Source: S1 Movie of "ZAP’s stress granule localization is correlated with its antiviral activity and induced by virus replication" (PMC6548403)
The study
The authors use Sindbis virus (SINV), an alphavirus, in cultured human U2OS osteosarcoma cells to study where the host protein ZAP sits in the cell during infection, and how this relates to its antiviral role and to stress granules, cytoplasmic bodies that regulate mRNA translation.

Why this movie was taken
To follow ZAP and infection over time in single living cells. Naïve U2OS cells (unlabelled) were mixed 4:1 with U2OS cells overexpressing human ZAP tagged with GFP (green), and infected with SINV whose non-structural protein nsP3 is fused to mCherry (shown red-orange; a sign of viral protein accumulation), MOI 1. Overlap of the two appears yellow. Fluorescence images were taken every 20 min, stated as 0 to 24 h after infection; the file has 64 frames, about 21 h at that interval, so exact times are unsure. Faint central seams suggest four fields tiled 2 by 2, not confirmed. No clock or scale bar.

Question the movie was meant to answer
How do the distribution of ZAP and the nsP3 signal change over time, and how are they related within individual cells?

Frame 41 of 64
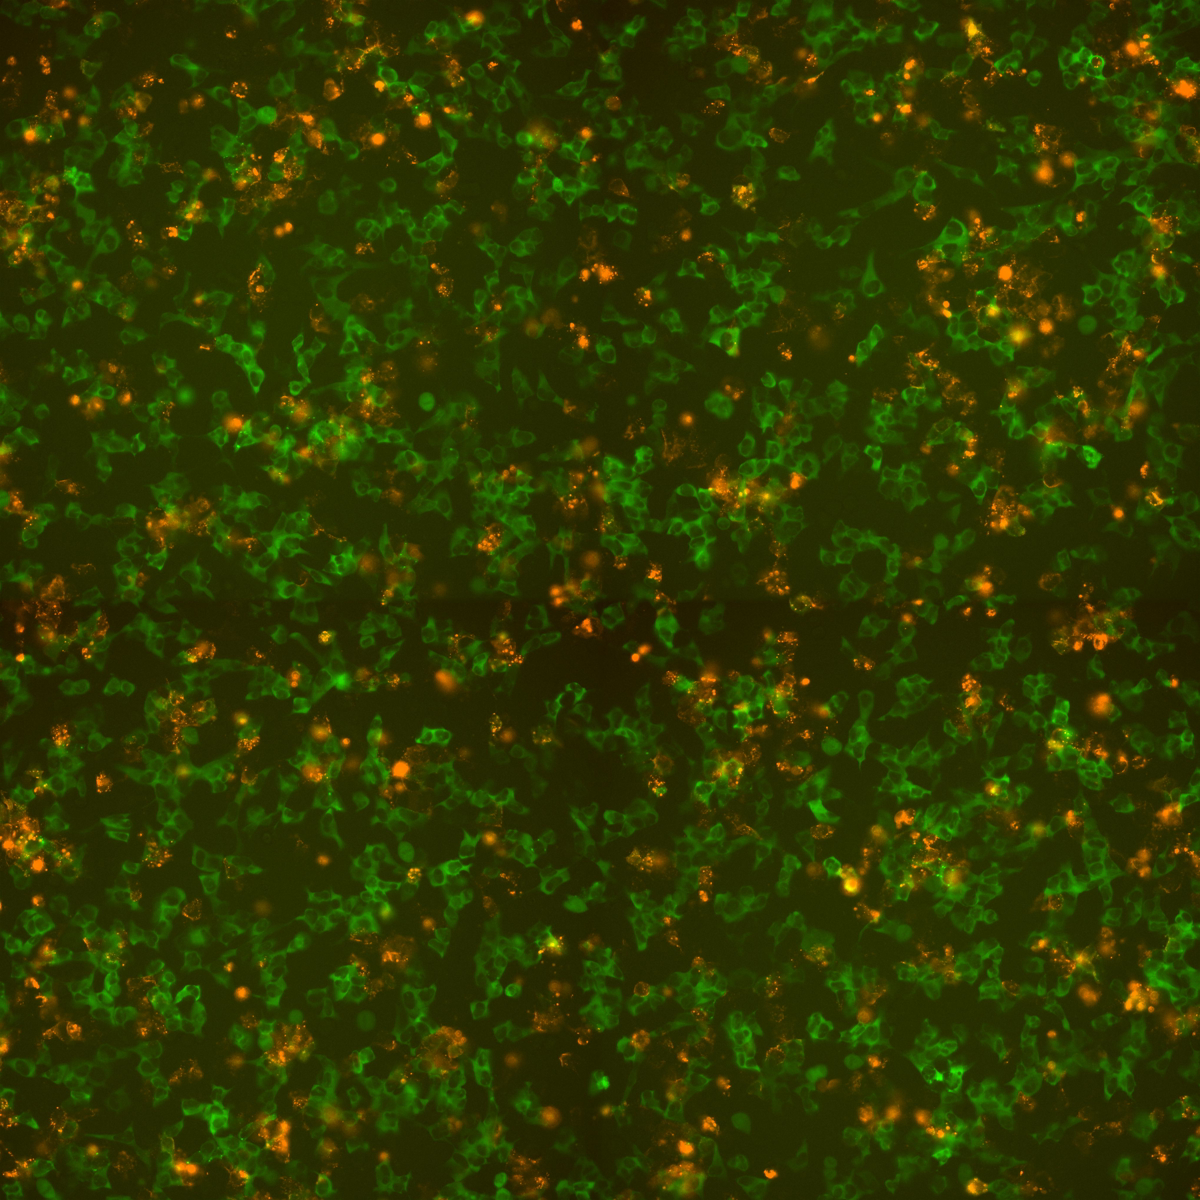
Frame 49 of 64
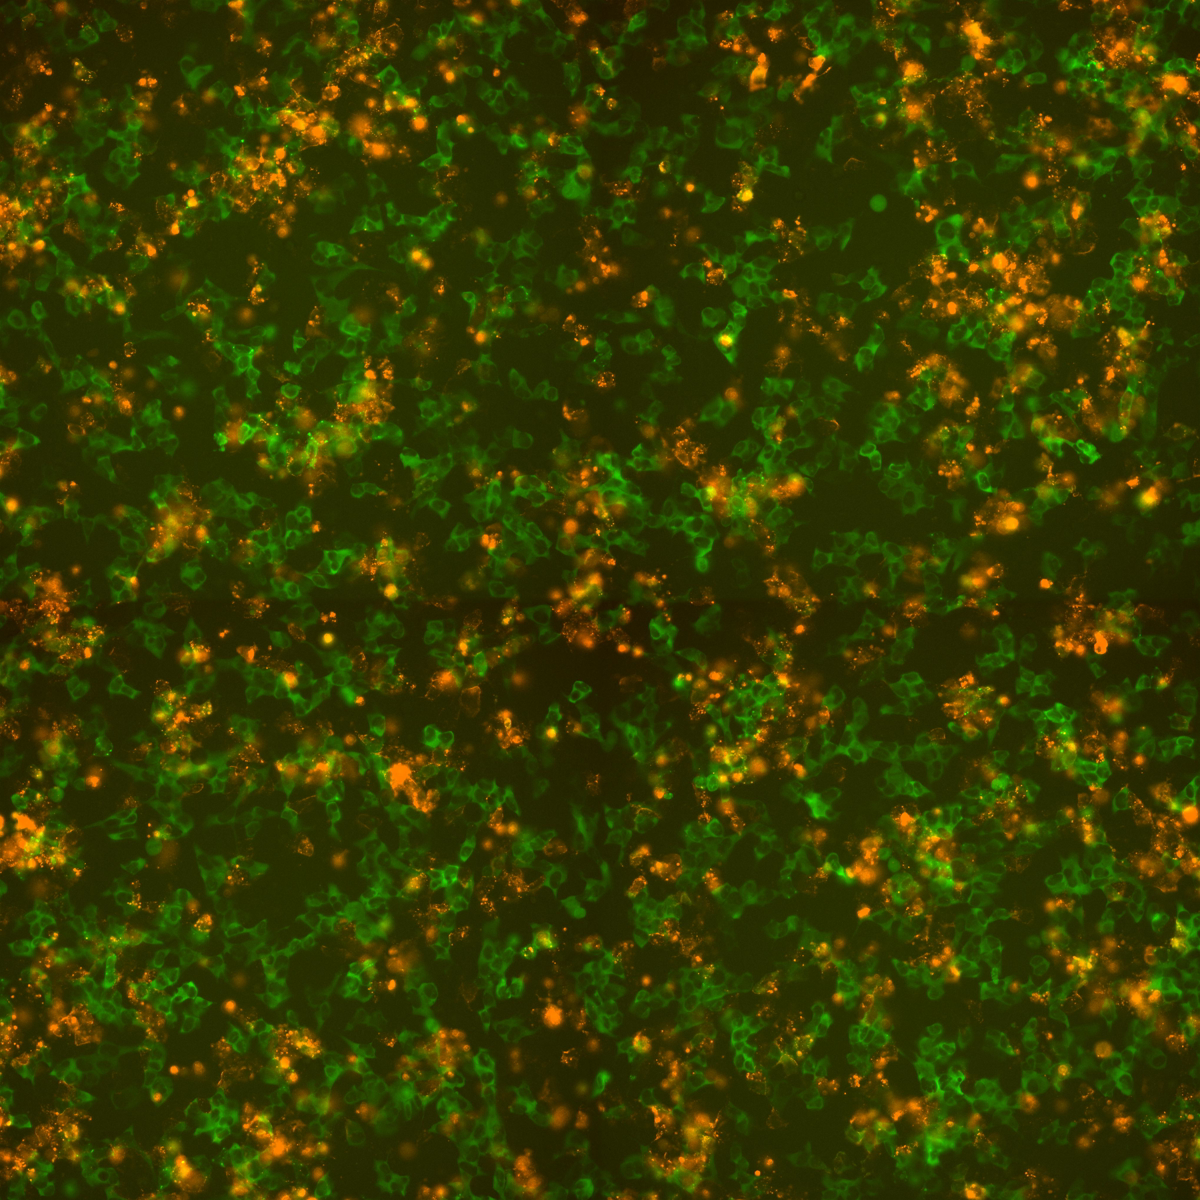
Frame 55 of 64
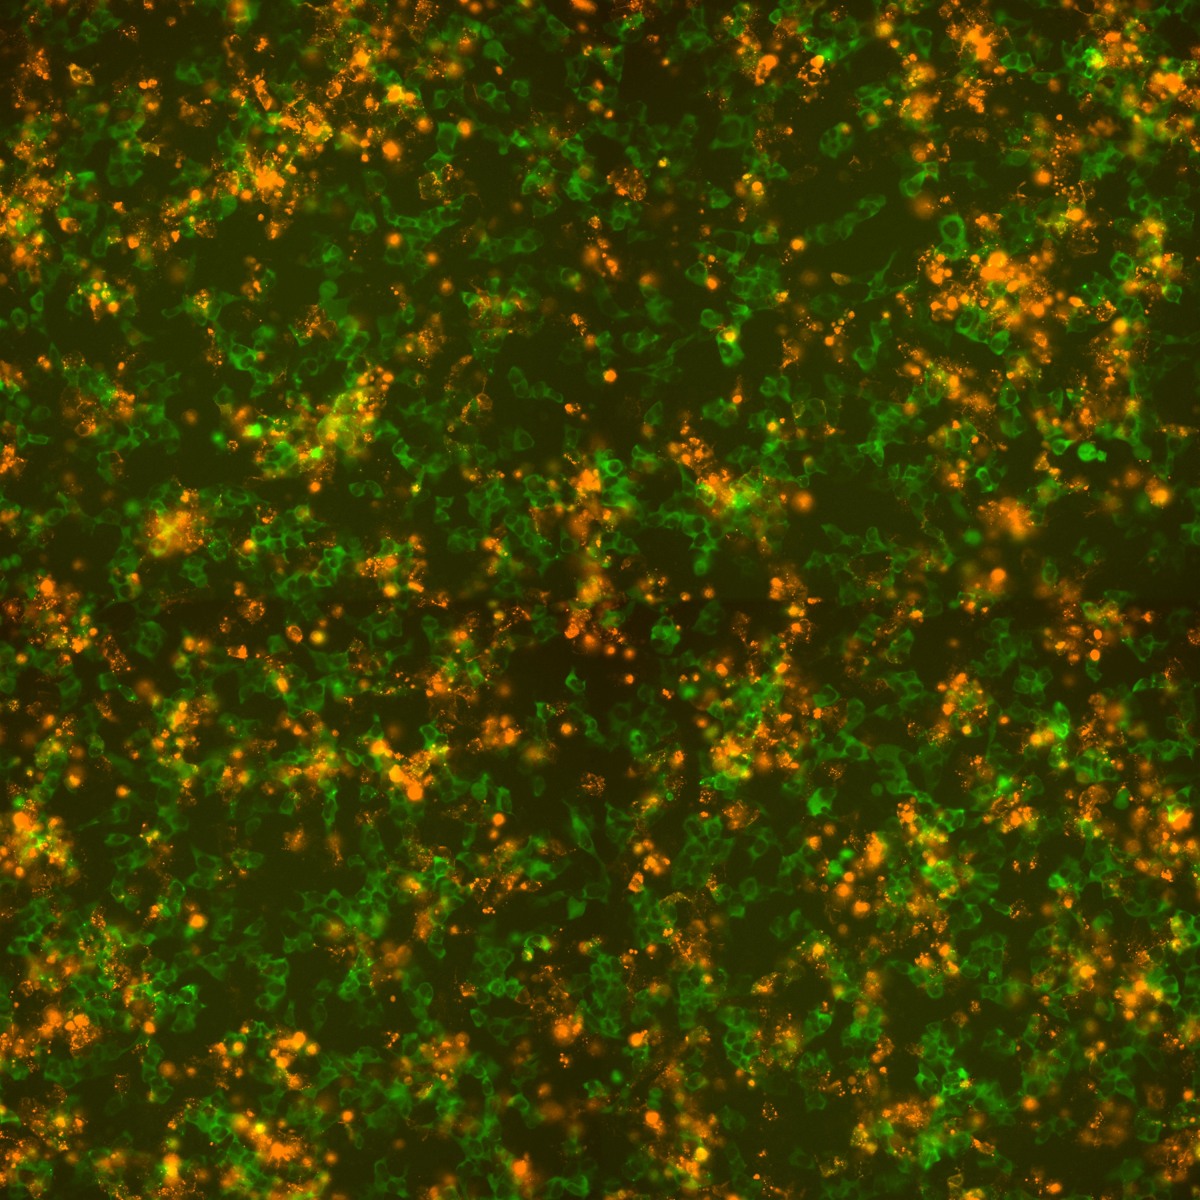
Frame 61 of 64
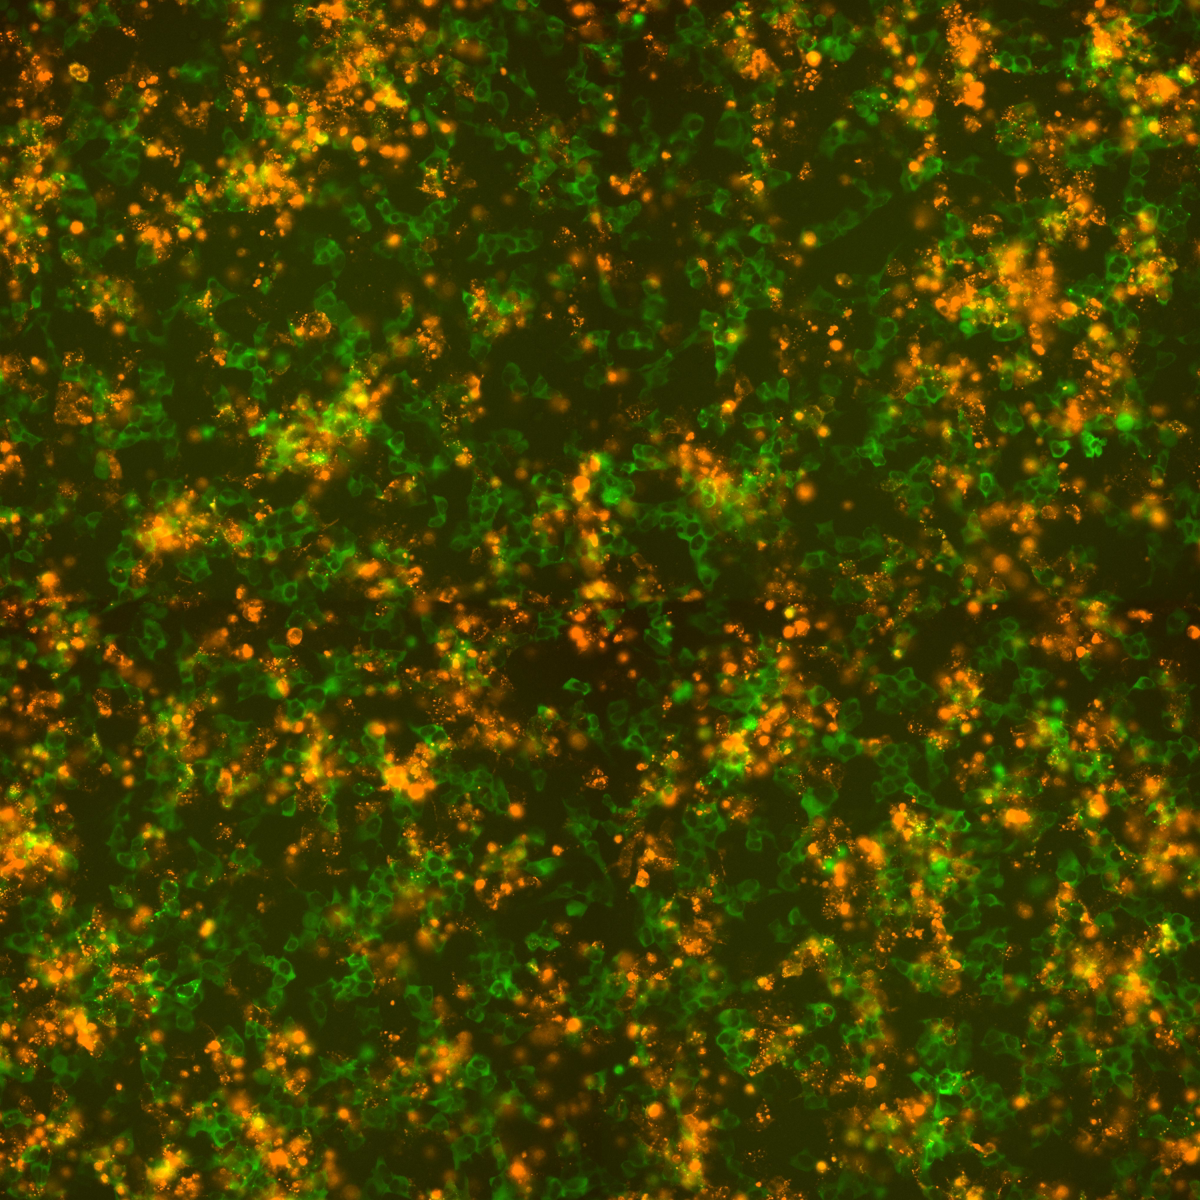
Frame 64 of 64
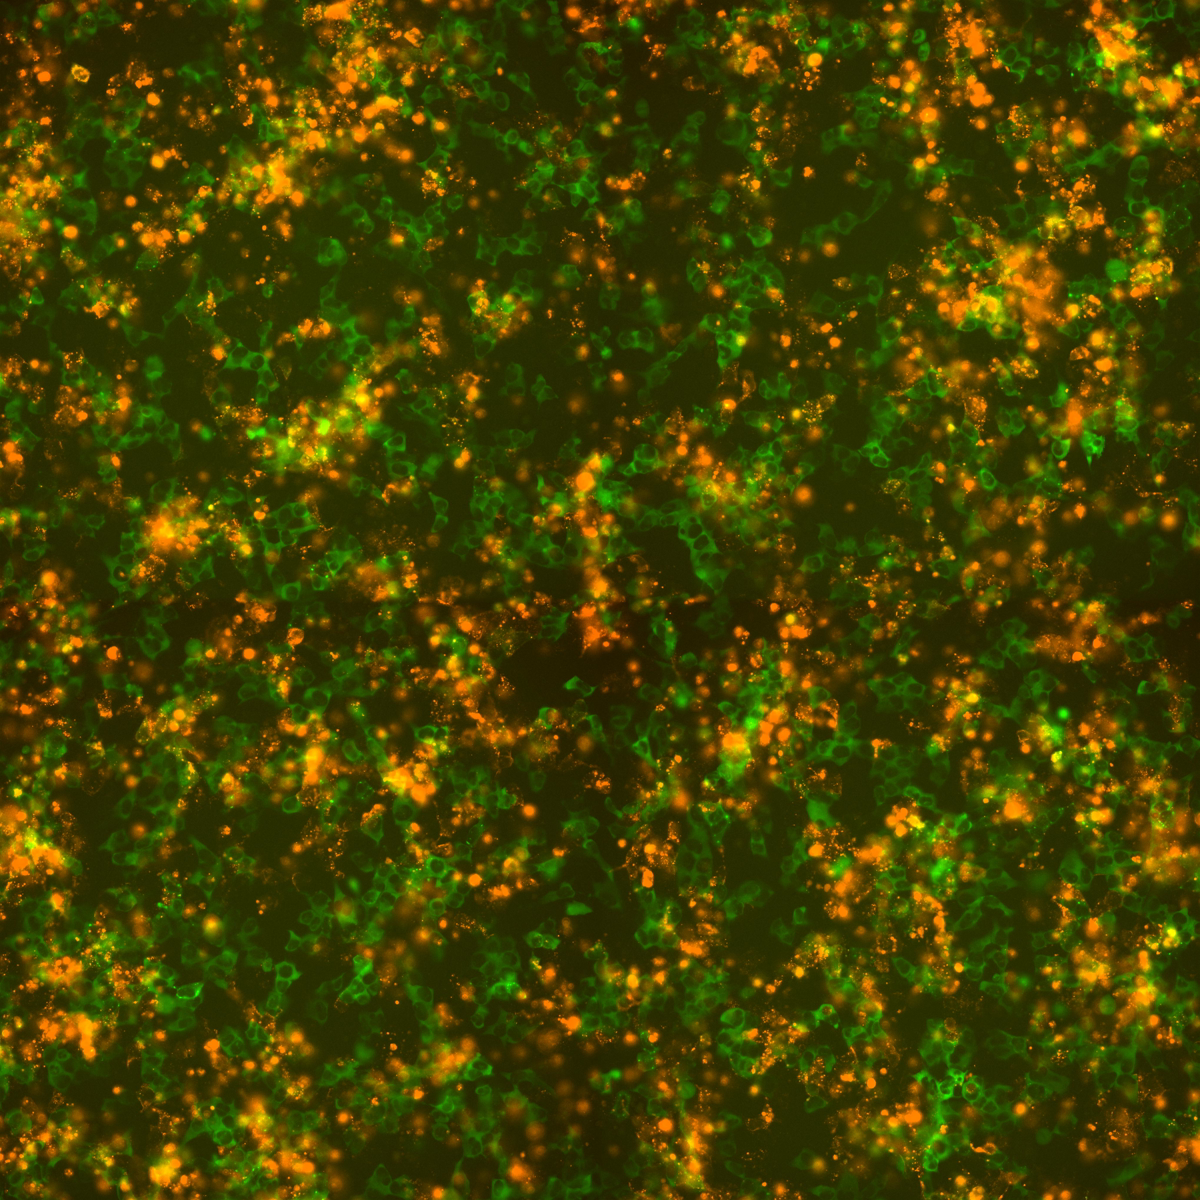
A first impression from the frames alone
ZAP gathers into dots before nsP3 becomes visible in the same cell. Seen: diffuse ZAP-GFP changes to sharp cytoplasmic dots while nsP3 over the cell is very low; weak nsP3 follows later, partly as glow from neighbours. Inference: ZAP relocation may report a very early infection step, such as incoming or low-level viral RNA, or a stress signal from infected neighbours, rather than respond to accumulated viral protein. Slow mCherry maturation could create part of the apparent lead.

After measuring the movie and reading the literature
ZAP dots without nsP3: already reported
In Sindbis-infected cultures the antiviral protein ZAP can gather into dots in a cell where no viral protein is visible, which I could see in 2 of 4 cells checked, but viral protein clearly following was seen in none of them, and the paper that published the movie already reports and counts this behaviour.

Two tests went against the finding or could not be run. nsP3 clearly following dots in the same cell was seen in 0 of 4 cells examined. Viral RNA in these cells, and a mock time-lapse, are not in the data.

What is seen is narrower: ZAP dots while red is at background, in 2 of 4 cells. In cell 1, at the edge of the left-central focus, dots appear at frames 42-46; strict spots go from 1-2 to 3-5 while red stays 2-6 levels above background. Its later red is glow, since the side of the bright neighbour facing it is no redder than a comparison sector. It then rounds and breaks up. Cell 4, in a smooth island, gains weaker dots at frames 61-64 with red at background, too late to know its outcome. Cell 2 already had spots at frame 38 and seems to lose them, though one contrast measure disagrees.

Cell 3, the second named place, is unresolved. Dots are visible from frames 56-57, but red over the spot rises first, from 1 at frame 46 to 25 at frames 54-55. I first read this as its own nsP3. The red ring does not follow the ZAP outline, so another cell is more likely.

The measurements have limits. One smooth control cell also scored up to 4 spots, the other none, so these calls rest partly on sight. A whole-field count mostly found cell corners. Orange bleed into green was removed.

The best explanation, untested in these cells, is the paper's: early replication after virus spread triggers granules before nsP3 is visible. Its controls argue against a signal from neighbours: a replicon without virions, IFN-beta and UV-inactivated virus gave no dots, while poly(I:C) did. About 15% of its 26 granule-positive cells held no detectable virus product, and a virus-free route exists for calicivirus (PMC8976915), so that rival is unlikely, not excluded. The IFN-beta movie had almost no dots.

The source paper already states the finding from this movie: granules precede nsP3, by 2-4 h in many cells, 22 of 53 dotted cells become nsP3-positive, and dots can dissolve in 1-2 h. Figs 1, 3, 4, 5 and S1-S4, S6 were viewed. Nothing is left as new.

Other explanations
1) Stress signal from infected neighbours without virus entry, about 0.1. For: cell 1 touches a heavily infected cell; paracrine granules exist in calicivirus infection (PMC8976915). Against: replicon and IFN-beta controls negative.
2) Incoming viral RNA alone, about 0.03. Against: UV-inactivated virus gives no dots.
3) nsP3 present but too dim, or mCherry not yet mature, about 0.3 as a contributor. For: field red noise is 4-12 levels. Against as full cause: the paper gives a 2-4 h lead and 31 of 53 dotted cells never showed nsP3.
4) Cell edges, rounding or orange bleed mimic dots. Rejected for cell 1 at frames 42-46 (flat, red at background), but a smooth control cell scoring up to 4 spots shows edges do fool the measure. Cell death may explain cell 1's clumps at frames 47-50.
5) In cell 3, nsP3 came before the dots in the same cell, about 0.2 for that cell. For: red rises first. Against: the red does not follow the ZAP outline.

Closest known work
Nearest: PMC6548403, the source (opened). Same cells, same movie, same claim, with larger counts and most controls the first reader asked for. Nothing in the finding is left as new.
PMC8976915 (opened, passages): virus-free supernatant from calicivirus-infected cells induces G3BP1 foci in bystanders. Different virus and marker; no ZAP relocation test in the passages read.
PMC7307175, PMC7008361 and PMC6594655: abstracts only, not opened; RNase L granules and nsP3-G3BP, not ZAP timing.

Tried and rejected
Automatic dot-cluster counts: hits mostly cell corners and overlaps. First mask for cell 3 was centred too low and missed the red; redone in a check. My earlier reading that the red in cell 3 was probably its own nsP3 was dropped after the outline test. The strict isolated-spot test did not cleanly separate dots from edges in control A.

